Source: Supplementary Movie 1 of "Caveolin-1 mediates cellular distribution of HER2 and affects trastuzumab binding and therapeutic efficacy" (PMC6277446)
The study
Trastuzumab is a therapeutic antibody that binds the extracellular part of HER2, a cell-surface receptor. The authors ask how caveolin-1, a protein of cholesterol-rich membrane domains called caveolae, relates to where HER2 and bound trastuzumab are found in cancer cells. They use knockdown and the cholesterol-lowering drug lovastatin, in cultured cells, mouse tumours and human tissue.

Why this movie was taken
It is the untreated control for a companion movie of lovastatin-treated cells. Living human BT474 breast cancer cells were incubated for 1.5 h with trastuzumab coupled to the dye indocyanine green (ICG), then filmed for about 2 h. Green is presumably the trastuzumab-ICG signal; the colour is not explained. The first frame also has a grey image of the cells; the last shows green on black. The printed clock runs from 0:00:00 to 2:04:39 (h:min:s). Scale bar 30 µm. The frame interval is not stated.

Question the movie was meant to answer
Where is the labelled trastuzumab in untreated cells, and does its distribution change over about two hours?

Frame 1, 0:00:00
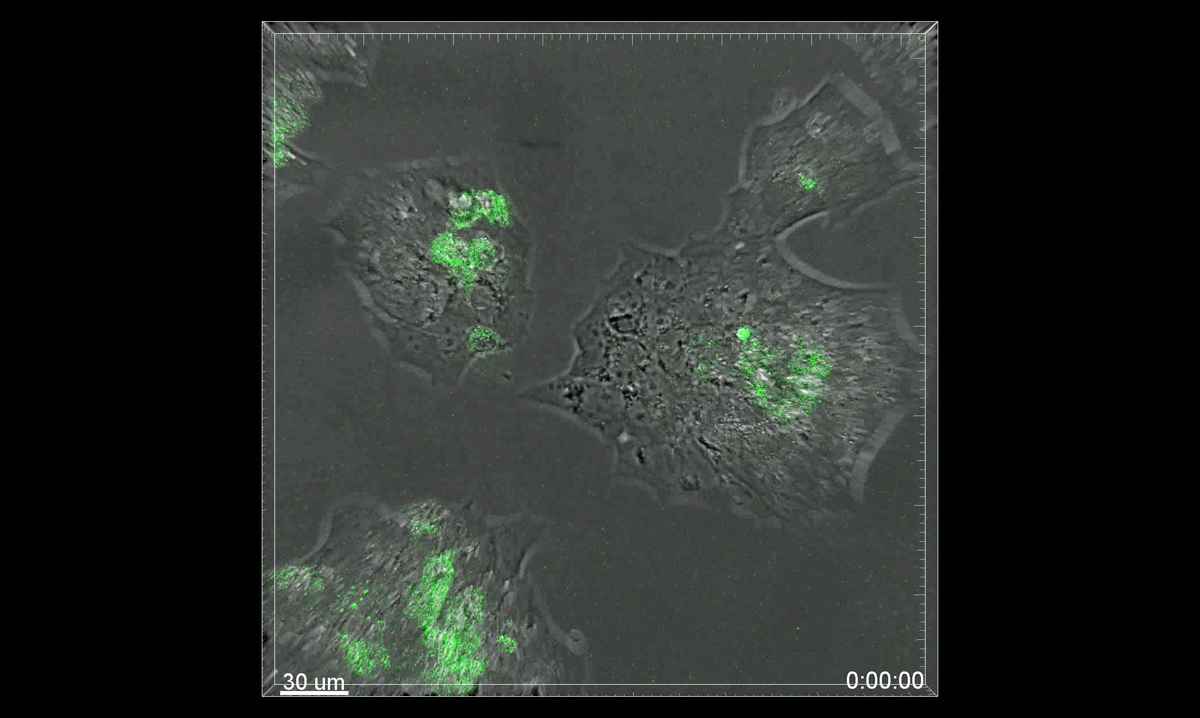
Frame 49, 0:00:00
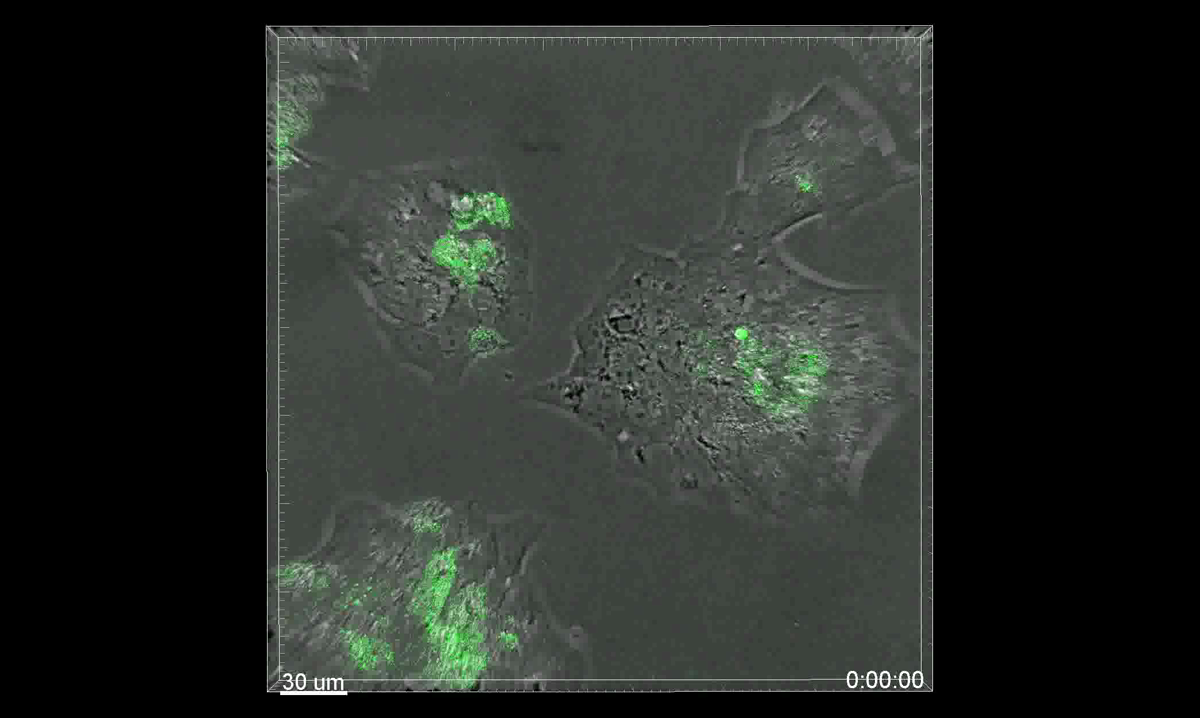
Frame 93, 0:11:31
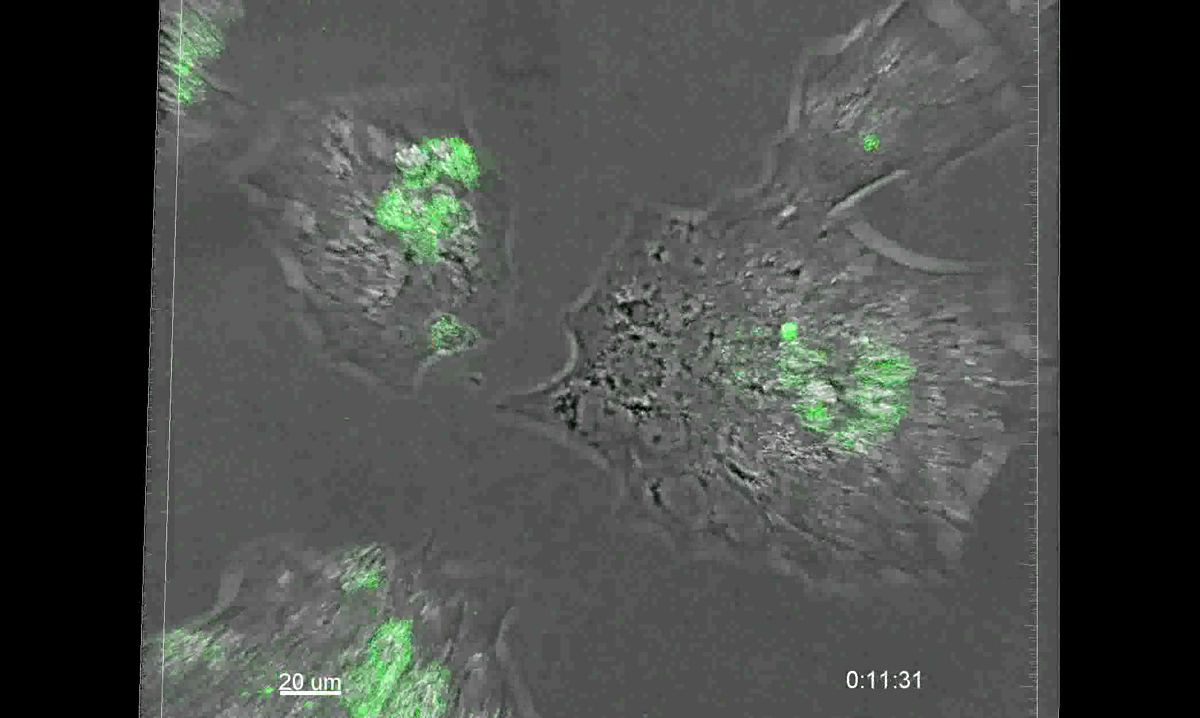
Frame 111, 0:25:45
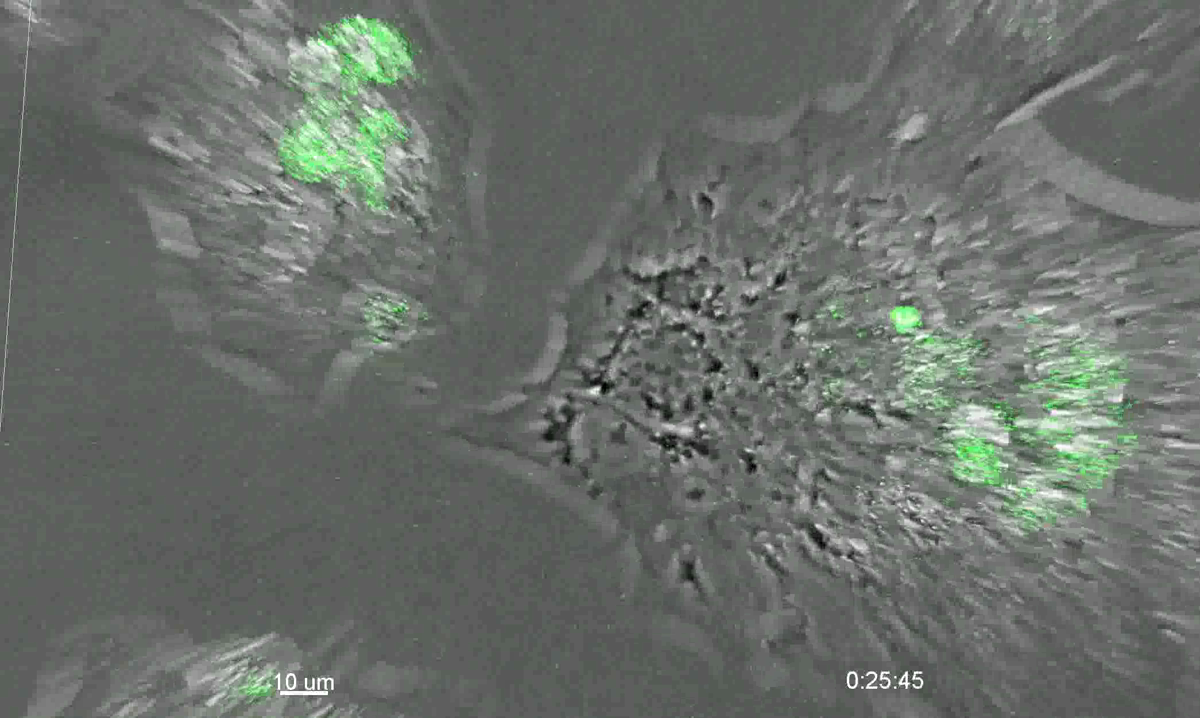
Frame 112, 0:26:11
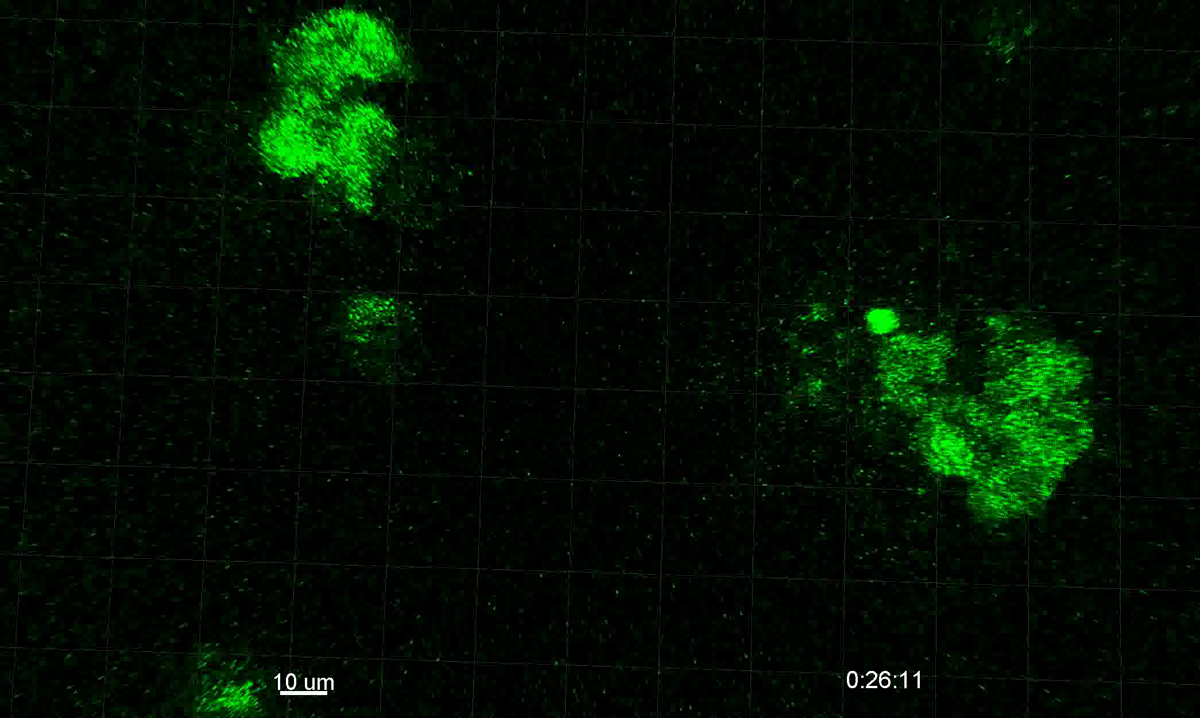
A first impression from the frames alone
Antibody is nearly all-or-none between neighbouring cells of a HER2-amplified line, and the labelled cells are the rounded ones. Seen in frames: strong trastuzumab-ICG is confined to groups of rounded bodies about 12-15 µm across, over refractile parts of the islands. Most of the spread area, including visible cell outlines in the pointed half of the right island, stays almost unlabelled for two hours. Established: BT474 is HER2-amplified, so most cells would be expected to bind antibody, and cyanine dyes including ICG can stain membrane-compromised cells non-specifically. Inference: the label may report cell state (rounded or loosely attached, high HER2, or injured) as much as receptor traffic. Flat cells lying outside the imaged depth are the main technical alternative. The choice matters because the untreated baseline would then describe only a subset of cells.

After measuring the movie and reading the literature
Labelled HER2 antibody marks only some cells
In two films of a breast cancer line expected to carry the drug's target on nearly every cell, the dye-labelled antibody lights up only patches of each cell island, but missing controls mean that the dye's chemistry, shallow imaging or injured cells could explain it without new biology.

The cause of the pattern is untested: there is no HER2 counterstain, viability dye, isotype or free-dye control, or calibrated full-depth stack, and none can be recovered from the files.

What is seen is patchy trastuzumab-ICG. In 3 of 3 measured islands of the control field, label covers only 23%, 8% and 36% of the area. Elsewhere the islands are barely brighter than cell-free ground (5.1 versus 4.6, against 83 where labelled), with more residual signal in the bottom island. Black clipping is not the reason in this movie. The patches stay put: 3% of late label lies more than about 10 µm from earlier label, in one frame pair. The lovastatin movie repeats the patchiness, with a clipped background.

Two parts of the reader's claim fail or weaken. Labelling is not all-or-none: 4 of 8 complete segments in the control are dim. Rounding is not a rule: control label lies over rough relief, but in the lovastatin movie the one prominent round refractile cell is nearly dark beside a bright elongated one. Cells themselves could not be counted, because segments merge and unlabelled cells have no marker.

I favour, at about 40%, a signal that depends on bound and processed antibody and on how much membrane is stacked. A published trastuzumab-ICG was 50-fold quenched and minimal at 1 h; HER2 in SKBR3 is densest on large protrusions; BT474 forms multilayers. Against it, two hours brought no evident recruitment, and the conjugate here may not be quenched in the same way.

Injured cells or free dye remain open at 25%. Cyanine-labelled peptide binds dead cells. I first argued that labelled bodies have dark centres, but measurement does not bear this out: the centre is dimmer than the rim in 0 of 8 control and 2 of 17 lovastatin segments, with merging as a caveat. Limited depth stands at 20%: labelled bodies look cut at straight faces in side view, while relief in movie 2 argues partly against.

In the source passages read, the movies are cited only for surface versus vesicular signal. Fig. 2j shows many NCIN87 nuclei without trastuzumab stain, so incomplete labelling is already visible in print. Uneven HER2 and trastuzumab binding are documented elsewhere.

Conclusion: a real pattern of a known kind in two fields, and a caution that the movies show signal from only part of each island. It is not evidence for a new cell state.

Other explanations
1. Injured cells or free dye, about 25%. For: a cyanine-labelled peptide (IRDye800CW) bound dead cells without its receptor (PMC8110618); plain 'ICG' may leave non-covalent dye; centre-to-rim ratios are at least 1 in 8 of 8 control segments, so filled bodies are not excluded; one solid bright body resembles debris. Against: labelled bodies largely keep their place for more than an hour; 1 of 1 prominent round refractile cell is nearly dark, although its viability is unknown. No viability, isotype or free-ICG control was found.
2. Limited imaging depth, about 20%. For: side views show labelled slabs with straight parallel faces in a thin stack, as if cut in z (inference; perspective view, not calibrated). Against: outlines and nuclei of the unlabelled pointed half are sharp from about 0:45, though transmitted light sections poorly; movie 2 bodies show relief at different depths and the pattern persists.
3. True HER2-low cells or a subclone, about 10%. For: sharp neighbour differences. Against: high bulk HER2/CAV1 ratio of BT474. HER2 per cell was not measured; one search found no matching report.
4. Junctional barrier to antibody, about 5%. Against: exposed island edges are unlabelled, and BT474 discs lacked the ZO-1 barrier seen in SKOV3 (PMC6209006).

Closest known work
Nearest: PMC3446396 (opened by passages). Same conjugate type; signal minimal at 1 h and bright internally at 8 h. Differs: 3T3/HER2 cells, no patchy labelling in the passages read.
PMC7729501 and PMC8623301 (opened by passages): HER2 uneven between and within SKBR3 cells, highest on large protrusions. Differs: Affibody-quantum dots, several-fold rather than near-absent.
PMC6209006 (opened by passages): bound trastuzumab heterogeneous in HER2+ xenografts including BT474. Differs: tissue scale.
PMC12729668 (opened by passages): BT474 multilayers, HER2 falling toward the spheroid core. Differs: spheroids.
PMC8110618 (opened by passages): cyanine-driven dead-cell binding of a peptide. Differs: dye and vector.
PMC12846978 (search result only): another quenched trastuzumab-ICG.
Left as new: only the description that, in two live BT474 fields, trastuzumab-ICG is patchy within islands and stays in nearly the same places for over an hour in the control.

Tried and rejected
Automatic island outline merged the islands and left no cell-free control; replaced by hand outlines. Black clipping rejected for the main movie, not for movie 2. Saturation rejected. Rounding as a sufficient sign of label rejected. A general dark-centre pattern, used in my first draft as evidence against dead cells, was not supported by the centre-to-rim test and is withdrawn. A draft eccentricity of 0.97 is withdrawn: it came from a fragment cut by the measuring frame. The draft unlabelled excess of 0.2-0.7 understated the bottom island (up to 1.8). Watershed merged neighbouring cells and one segment in a check is clock or frame text, so it gives no cell count.

